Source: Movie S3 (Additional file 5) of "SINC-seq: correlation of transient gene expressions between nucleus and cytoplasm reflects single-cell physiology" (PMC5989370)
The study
The authors built a microfluidic chip meant to separate the cytoplasmic RNA of one cell from its nucleus, so that the two can be sequenced separately. The cells are human K562 leukaemia cells. A single cell is held by flow at a hydrodynamic trap (3 µm wide constriction). A voltage is then applied, intended to lyse the cell membrane and draw cytoplasmic RNA to an outlet well by isotachophoresis while the nucleus stays at the trap.

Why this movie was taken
It records one individual run, experimental run #69, as part of checking fractionation quality. Single panel, transmitted-light view of the channel junction and trap; the image is much darker in the last frame. No stain, marker or sodium butyrate treatment is stated for this run. Nominal channel width is 50 µm; there is no scale bar. The printed clock runs from 0.00 to 13.70 s; whether 0 s is the moment of voltage onset is not stated. The wells are not labelled.

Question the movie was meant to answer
What happens to the trapped cell and its contents during the run, and where do they end up?

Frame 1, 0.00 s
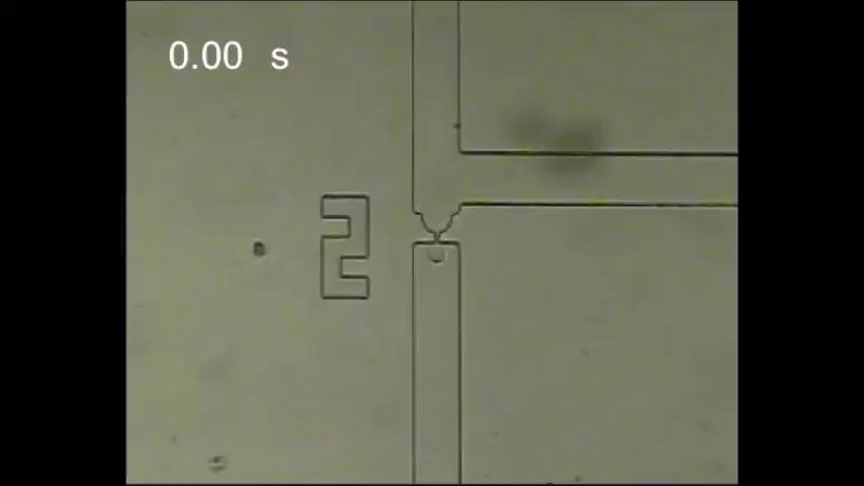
A single K562 cell, a non-adherent leukaemia cell, sits at the mouth of the 3 µm constriction, apparently still whole. Its smooth, rounded lower edge bulges into the channel below the trap. Scaled against the nominal 50 µm channel, it is roughly 15 to 20 µm across, as expected for a K562 cell. The gap is far too narrow for it to slip through undeformed, so flow toward the constriction presumably presses it there.

Two compartments matter here: the cytoplasm, with its mRNA and ribosomes, and the nucleus, where chromatin and unexported transcripts sit inside an envelope stiffened by lamins. The plasma membrane normally insulates the cell, so an applied field concentrates across it and can open pores. Negatively charged RNA should then migrate toward the anode, and isotachophoresis should focus it between leading and trailing ions. The nucleus, larger and bound to cytoskeleton, should be too big to pass the gap unless it deforms or ruptures. The run tests whether this separation holds.

At this moment I see no bleb, debris plume or material beyond the constriction. Without stain, contrast comes from refractive index, so neither RNA nor a distinct nucleus can be identified, and early leakage of small molecules would go unnoticed.

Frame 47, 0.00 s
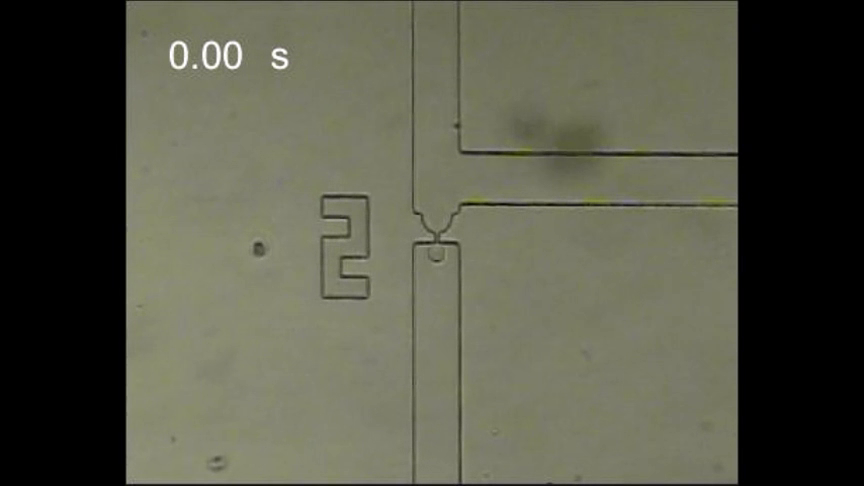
The K562 cell stays trapped and shows no sign of lysis. It keeps the same position, size and rounded outline at the constriction, shifting by less than 0.2 µm, with no swelling, bleb or material on the far side. Its full border is easier to trace now, but stationary specks elsewhere sharpen too, so this is image quality rather than a change in the membrane or cytoplasm.

The printed clock has not advanced, but several separate pictures of the cell follow one another here, so this is a real wait with the cell seated stably and not one held image. How long it lasts is not printed, nor whether a field is on yet. It does give a clean baseline: a cell with a continuous, smooth edge, presumably with its membrane still sealing in the cytoplasm. Loss of that edge or its contrast, or a smaller body left behind, would be the first visible hint of lysis. Pores too small to alter the outline would remain undetected.

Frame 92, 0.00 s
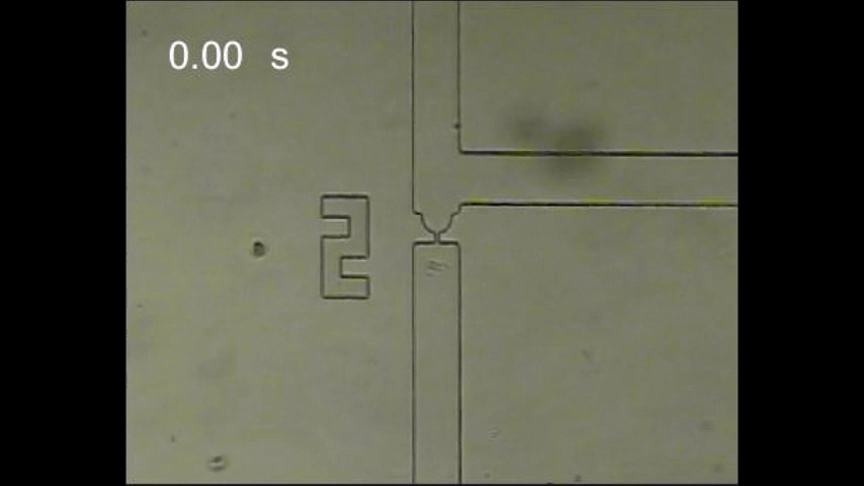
The K562 cell loses both its smooth outline and its seat at the constriction. It is rounded and seated in one picture; in the next the trap mouth is empty, and a grainy, streaky body with about half the contrast lies in the channel, its centre about 12 µm farther from the gap. The pictures may be most of a second apart, so it could have changed at the trap before it moved. Nothing visible has passed through to the far side.

The field has probably opened the plasma membrane, letting soluble cytoplasm escape and lowering the refractive contrast that drew the edge. In another run from the same study, #55, a seated cell turned from smooth to grainy while still at the gap, so this loss of outline needs neither motion nor displacement. The channel walls stay equally sharp, so the microscope did not lose focus, though the body itself could have shifted in depth. A separate push, by electroosmosis or a flow change, would then have unseated it.

Such a change fits voltage onset, though onset is not marked. The patch is probably a permeabilised cell still carrying its nucleus; a displaced whole cell is less likely but not excluded.

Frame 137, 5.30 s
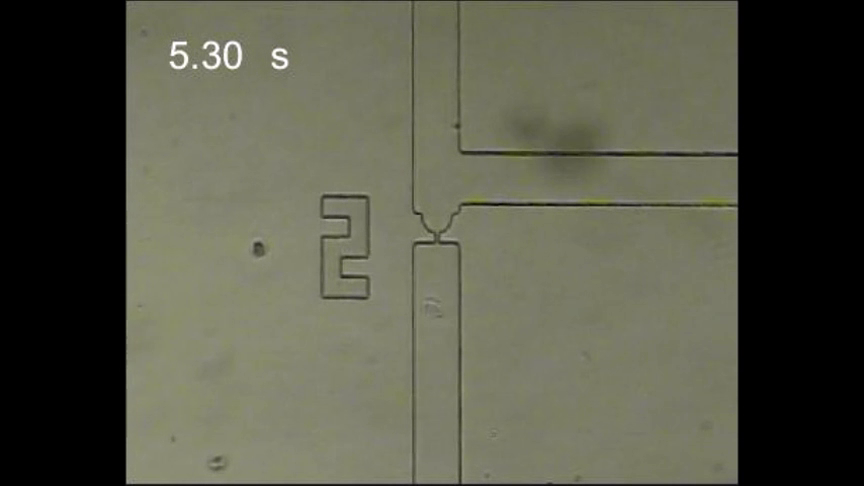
The cell, or what remains of it, stays together as one compact body and drifts away from the constriction. Its centre moves from roughly 25 to 69 µm below the gap, and it speeds up: about 17 µm by 3.59 s, then 11 µm by 4.45 s and 16 µm by 5.30 s. By the printed clock that is roughly 5, 13 and 19 µm/s, although the first value is uncertain because the clock jumps from 0.00 to 3.59 s. It stays roughly 20 to 25 µm across, as a faint, grainy patch with a curved edge. That persistence argues against a loose cloud of lysate, which should spread and fade.

Its weak contrast suits a permeabilised cell that has lost cytoplasm and probably still holds its nucleus, though a displaced whole cell or a swollen nucleus is not excluded. In the study's stained run, nucleic-acid signal leaves the cell through the gap. If the polarity is the same here, negatively charged chromatin should be pulled that way too, so the opposite drift points to liquid flowing backward and overcoming that pull. Electroosmosis along negatively charged walls runs toward the cathode (PMC8247933), which would fit, but pressure would do the same. Nothing visible has crossed the constriction, and the nucleus, if in this body, is not being held at the trap.

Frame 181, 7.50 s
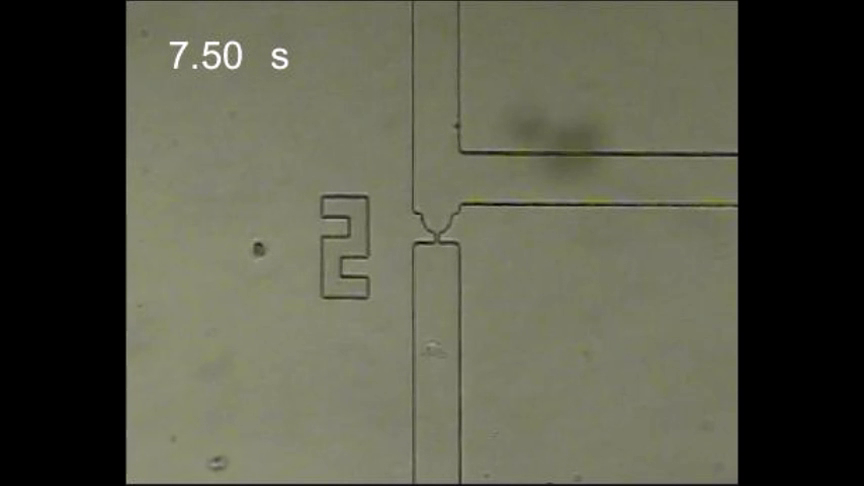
The cell or its remnant keeps travelling away from the trap without dispersing, so whatever nucleus it holds is being carried farther from the site meant to retain it. Its centre moves from about 70 to 116 µm below the gap, covering roughly 22 µm by 6.15 s and 24 µm over the next 1.35 s. Its speed therefore peaks near 25 µm/s and eases to about 18 µm/s, so the earlier speeding-up does not continue. Steady transport by liquid flow or electromigration still fits better than a single kick at the start; a slowly changing field or flow could explain the varying pace.

The body now looks flatter and more irregular, possibly because a soft, permeabilised cell or nucleus is tumbling or deforming, though its faint outline makes this uncertain. Its cohesion probably reflects chromatin, lamina and cytoskeleton still holding together. No visible fragment splits off or crosses the constriction; RNA could be leaving unseen.

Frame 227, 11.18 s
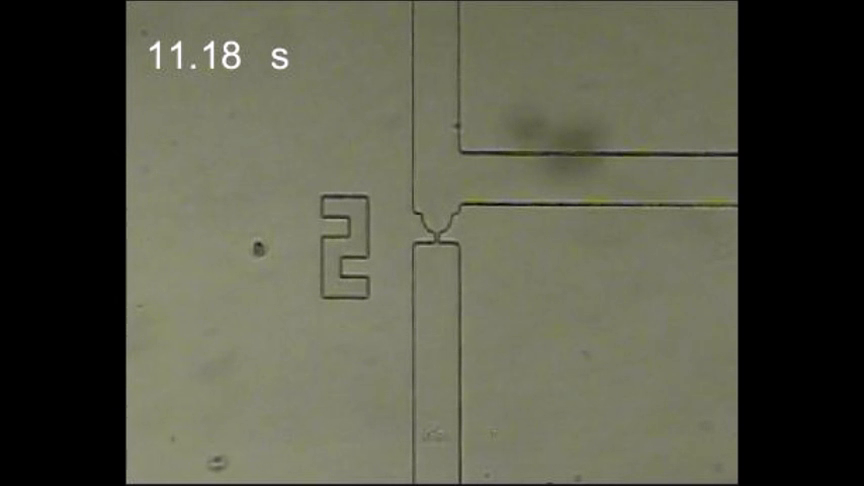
The cell or its remnant keeps being carried away from the trap as one coherent body, so the nucleus, if it is inside, is being lost from the retention site. Its centre moves from about 115 to 207 µm below the constriction in 3.7 s, averaging 25 µm/s, without reversing or spreading. It covers 21-26 µm at each step, including the longer last clock interval, so the slowing I reported earlier was probably transient or a timing artefact. Such steady travel suits sustained bulk flow; if RNA is drawn through the gap, electroosmotic or pressure-driven flow could be carrying this larger body the opposite way.

The body stays a flattened, grainy patch at least 20 µm wide. Its contrast dips by about a quarter at 9.21-10.06 s and partly recovers by 11.18 s. A residue still draining soluble cytoplasm should only keep fading, so tumbling or a shift in depth explains this dip better. Most loss of cell contents that changes contrast probably came when the cell first left its seat. Nothing visible remains at or beyond the constriction, and where the RNA goes cannot be seen.

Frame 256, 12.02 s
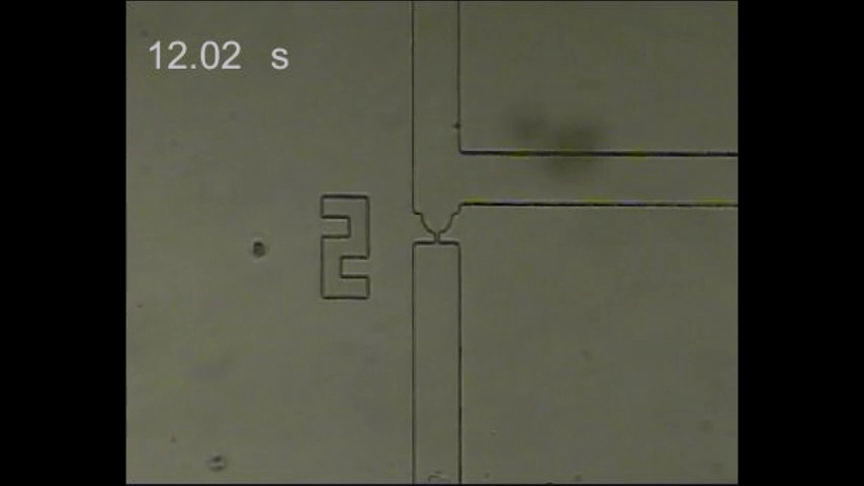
The cell or its remnant is now being carried out of view down the channel, away from the trap, so any nucleus inside it has not been retained at the constriction. Its trailing edge moves about 48 µm farther from the gap in 0.84 s, roughly 57 µm/s and about twice the earlier pace, so my "steady travel" no longer holds. A rising field or flow could explain this, but only still positions are shown and a skipped image or uneven clock could too.

The part still visible keeps a curved, grainy edge nearly 20 µm wide, which still suggests a cohesive cell body or nucleus-containing residue rather than dispersed lysate. The rest is cut off, so late rupture cannot be judged. The darkening also dims the printed clock, so it is a video fade and not a loss of cell contents. The trap stays visibly empty, and the fate of the RNA remains unseen.

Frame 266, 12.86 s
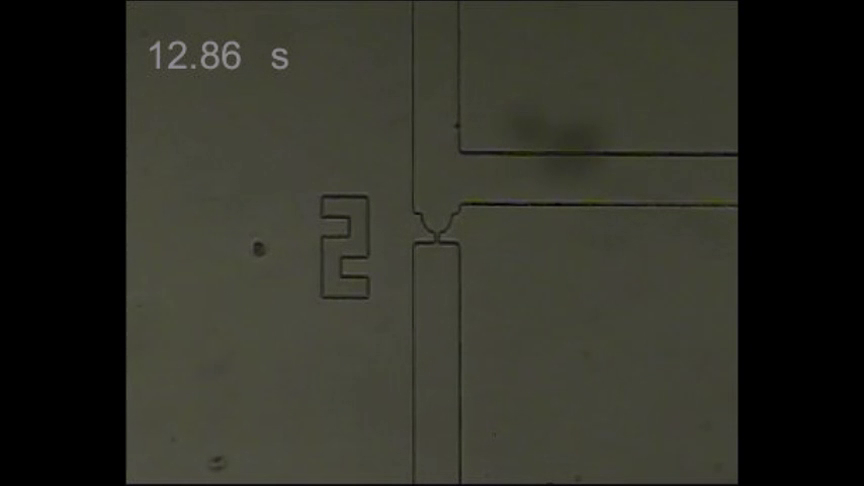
The cell or its remnant has now left the imaged part of the channel, moving away from the trap, so any nucleus it still held was not retained at the constriction in this run. The last visible sliver is gone, and its trailing edge needed only about 10-15 µm more to leave view. Either the earlier pace of about 24 µm/s or the faster last step would do that within 0.84 s, so this exit does not show whether transport really sped up.

No visible ghost, nucleus or debris is left in the trap, along the path or beyond the gap. This suggests that the body left largely in one piece without sticking to the walls, although thin membrane or chromatin strands could be missed, especially as the video fades. Carry-over with the liquid remains the likeliest cause, perhaps electroosmotic or pressure-driven. The empty channel cannot show whether RNA had already separated through the gap or was carried away inside the cell.

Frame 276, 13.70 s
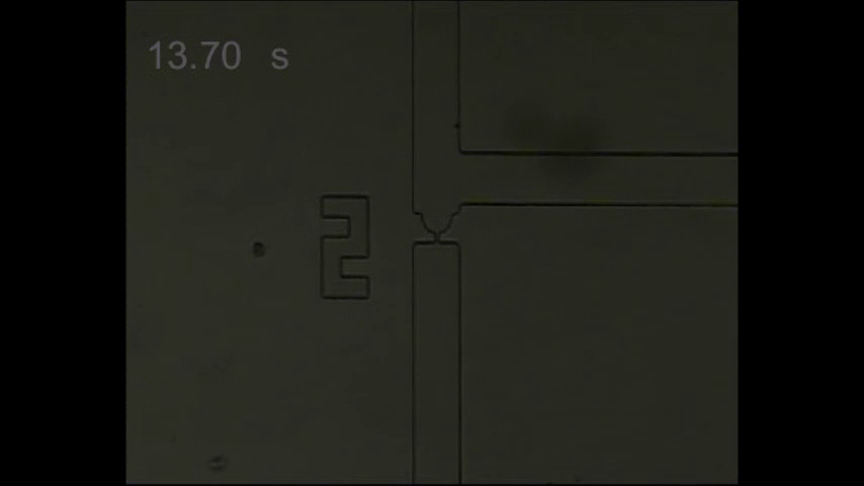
The trap and the visible channel stay free of cell material: no K562 cell, nucleus or fragment drifts back to the constriction or appears beyond it by 13.70 s. Only the fading video changes. The earlier departure was therefore not reversed while we watched, which fits transport away from the gap continuing, though an empty channel cannot show whether liquid is still moving.

For the run as a whole, the cell body left its seat and travelled away from the constriction as one faint, cohesive patch. If the nucleus was inside, as the body's size and cohesion suggest, the nucleus was not retained. In run #55, which the authors label unsuccessful, a cell body also turned grainy and then left the trap in this direction. The resemblance is a warning sign, but departure alone does not show that the fractions mixed. Lysis is likely but unproven, because no dye reports the membrane. Cytoplasmic RNA may have migrated through the gap before or during the departure, or left with the body; only RNA measured from each side could decide.

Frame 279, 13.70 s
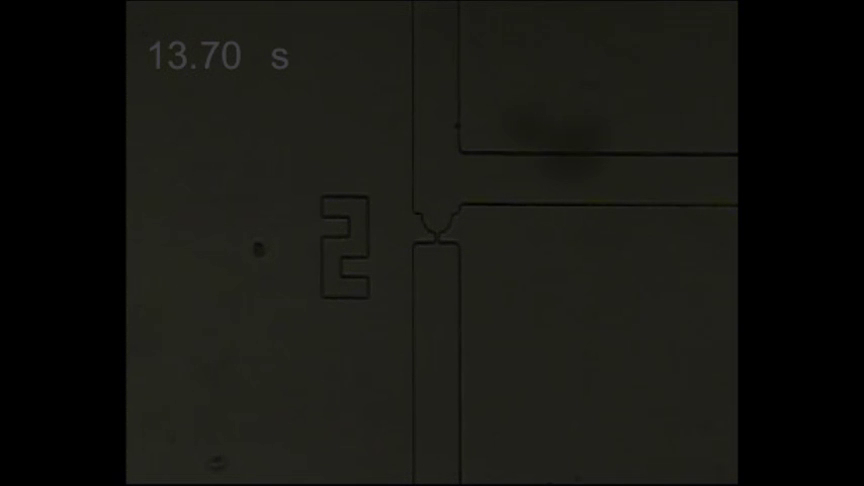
The trap and channel show no new biological change: no cell, nucleus or fragment comes back to the constriction or appears beyond it. The printed clock stays at 13.70 s while the whole picture dims, so this is probably the held, fading end of the video and adds no real observation time. It cannot show whether flow or the field is still acting.

The body's departure shows that the trap did not retain it, but not that nuclear and cytoplasmic RNA mixed. If the membrane had opened and RNA migrated through the gap, as the stained signal does in the study's other run, while a nucleus-containing residue went the other way, the two pools could still have ended up apart. If the cell left with its cytoplasm inside, they did not separate. The unstained images cannot distinguish these outcomes.

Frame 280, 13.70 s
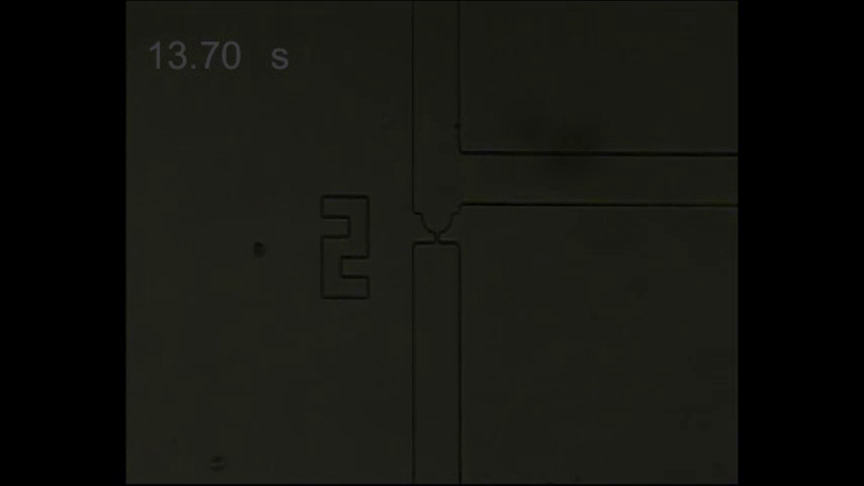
The system shows no further biological change. With the image brightened, the trap mouth and the visible channels on both sides still hold no recognisable cell, nucleus or fragment, so the emptiness is not just an effect of the dimming. The clock remains at 13.70 s, so this frame adds no evidence about how long the field or flow lasted.

What the run does establish is that the K562 cell body left its seat and moved out of view as one cohesive patch, away from the constriction. A nucleus still inside would have gone with it, held together by lamina and chromatin, but the nucleus was never identified directly. Cytoplasmic RNA could have migrated through the gap if the membrane had opened, or left inside the body. Permeabilisation remains likely: contrast halved as the smooth edge was lost, the smooth edge never returned, and a seated cell in run #55 changed in the same way before it moved. A membrane-integrity dye and RNA measured from each outlet would test it.

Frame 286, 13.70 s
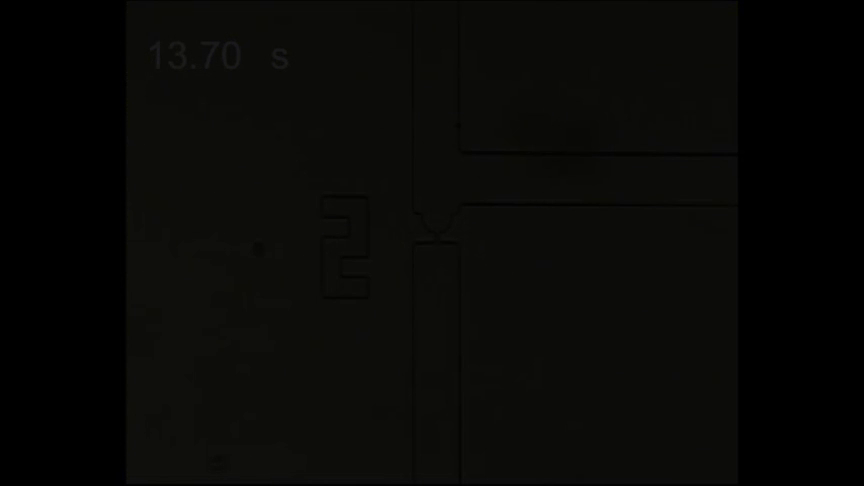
The K562 cell body does not return and no new cell material appears. The trap mouth and the visible channels on both sides stay empty while the picture fades at an unchanged 13.70 s, so this interval says nothing more about flow, field or RNA transport. The blurred dark patch beyond the constriction is not released lysate: it was there before the cell changed, stays still, lies across the channel wall, and a similar patch appears at almost the same place in run #55, so it is probably dirt in the optics.

RNA freed through a permeabilised membrane most likely went through the gap, away from the departing body, because that is the way the stained nucleic-acid signal moves in the study's SYBR Green II run while a bright, probably nuclear body stays at the trap. This assumes the same polarity here, which the unlabelled wells do not confirm. The nucleus would then not have followed the RNA to its outlet, and the likelier loss is RNA still held in the body when it left. Nuclear-retained transcripts or genomic DNA in the cytoplasmic outlet would show that some carry-over had occurred after all.

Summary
A K562 cell is meant to be held at a gap too narrow for its nucleus while an electric field opens the plasma membrane and draws negatively charged cytoplasmic RNA away through the gap. At 0.00 s the cell sits stably at the trap with a smooth, rounded edge. While the clock still reads 0.00 s, it turns into a grainy body with about half the contrast and leaves its seat, as would fit voltage onset and lysis. The body, roughly 20 to 25 µm across, then travels away from the constriction: its centre is about 69 µm away at 5.30 s, 115 µm at 7.50 s and 207 µm at 11.18 s. It is leaving view at 12.02 s, is gone by 12.86 s, and has not returned by 13.70 s. The faint, cohesive patch is probably a permeabilised cell in which chromatin, lamina and cytoskeleton hold together; a displaced whole cell is less likely. Electroosmosis or pressure-driven flow could carry it. Nothing visible crosses the gap.

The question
The movie answers this partly. It clearly shows that the trap did not hold the cell body: seated in the first 0.00 s frame, in mid-channel at 5.30 s, at the edge of view at 12.02 s and absent at 13.70 s. The brightened last frame shows that this absence is not just darkness. The nucleus probably left inside this body, because no separate residue stays at the trap, but it was never identified. Lysis is likely but unproven. Unstained RNA cannot be seen; in the study's SYBR Green II run the stained signal crosses the gap and is focused beyond it, so freed RNA here probably took that route, opposite to the body, while any unreleased RNA left with the body. The final wells, and whether the fractions mixed, remain unknown. Run #55, labelled unsuccessful by the authors, shows a similar departure, but that does not settle the outcome of this run.

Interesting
1. The cell loses its smooth edge and half its contrast as it leaves the trap. This probably means that the membrane opened and soluble cytoplasm escaped, lowering refractive contrast. Confidence is moderate: the channel walls stay sharp, and in run #55 a seated cell changes in the same way before it moves, but a shift in depth could contribute. Quantitative phase imaging with a membrane-impermeant DNA dye would test it.

2. The body travels about 250 µm without visibly fragmenting or sticking to the wall, and its contrast dips and recovers instead of fading away. Lamina, chromatin and residual cytoskeleton may keep a permeabilised cell together. I am fairly sure of the cohesion but unsure of its cause. Lamin A/C knockdown or actin depolymerisation, with labelled nuclei, would test it.

3. The body moves away from the trap throughout, speeding up over the first steps and then moving mostly near 24 µm/s. If polarity matches the stained run, this is against the pull on its negatively charged chromatin, so bulk flow is the better explanation; electroosmosis along negatively charged walls runs toward the cathode (PMC8247933), and residual pressure would also fit. Confidence in the direction is high, in the mechanism low to moderate; the faster last step may be a timing artefact. Neutral tracer beads, current recordings and reversed polarity would separate these drives.

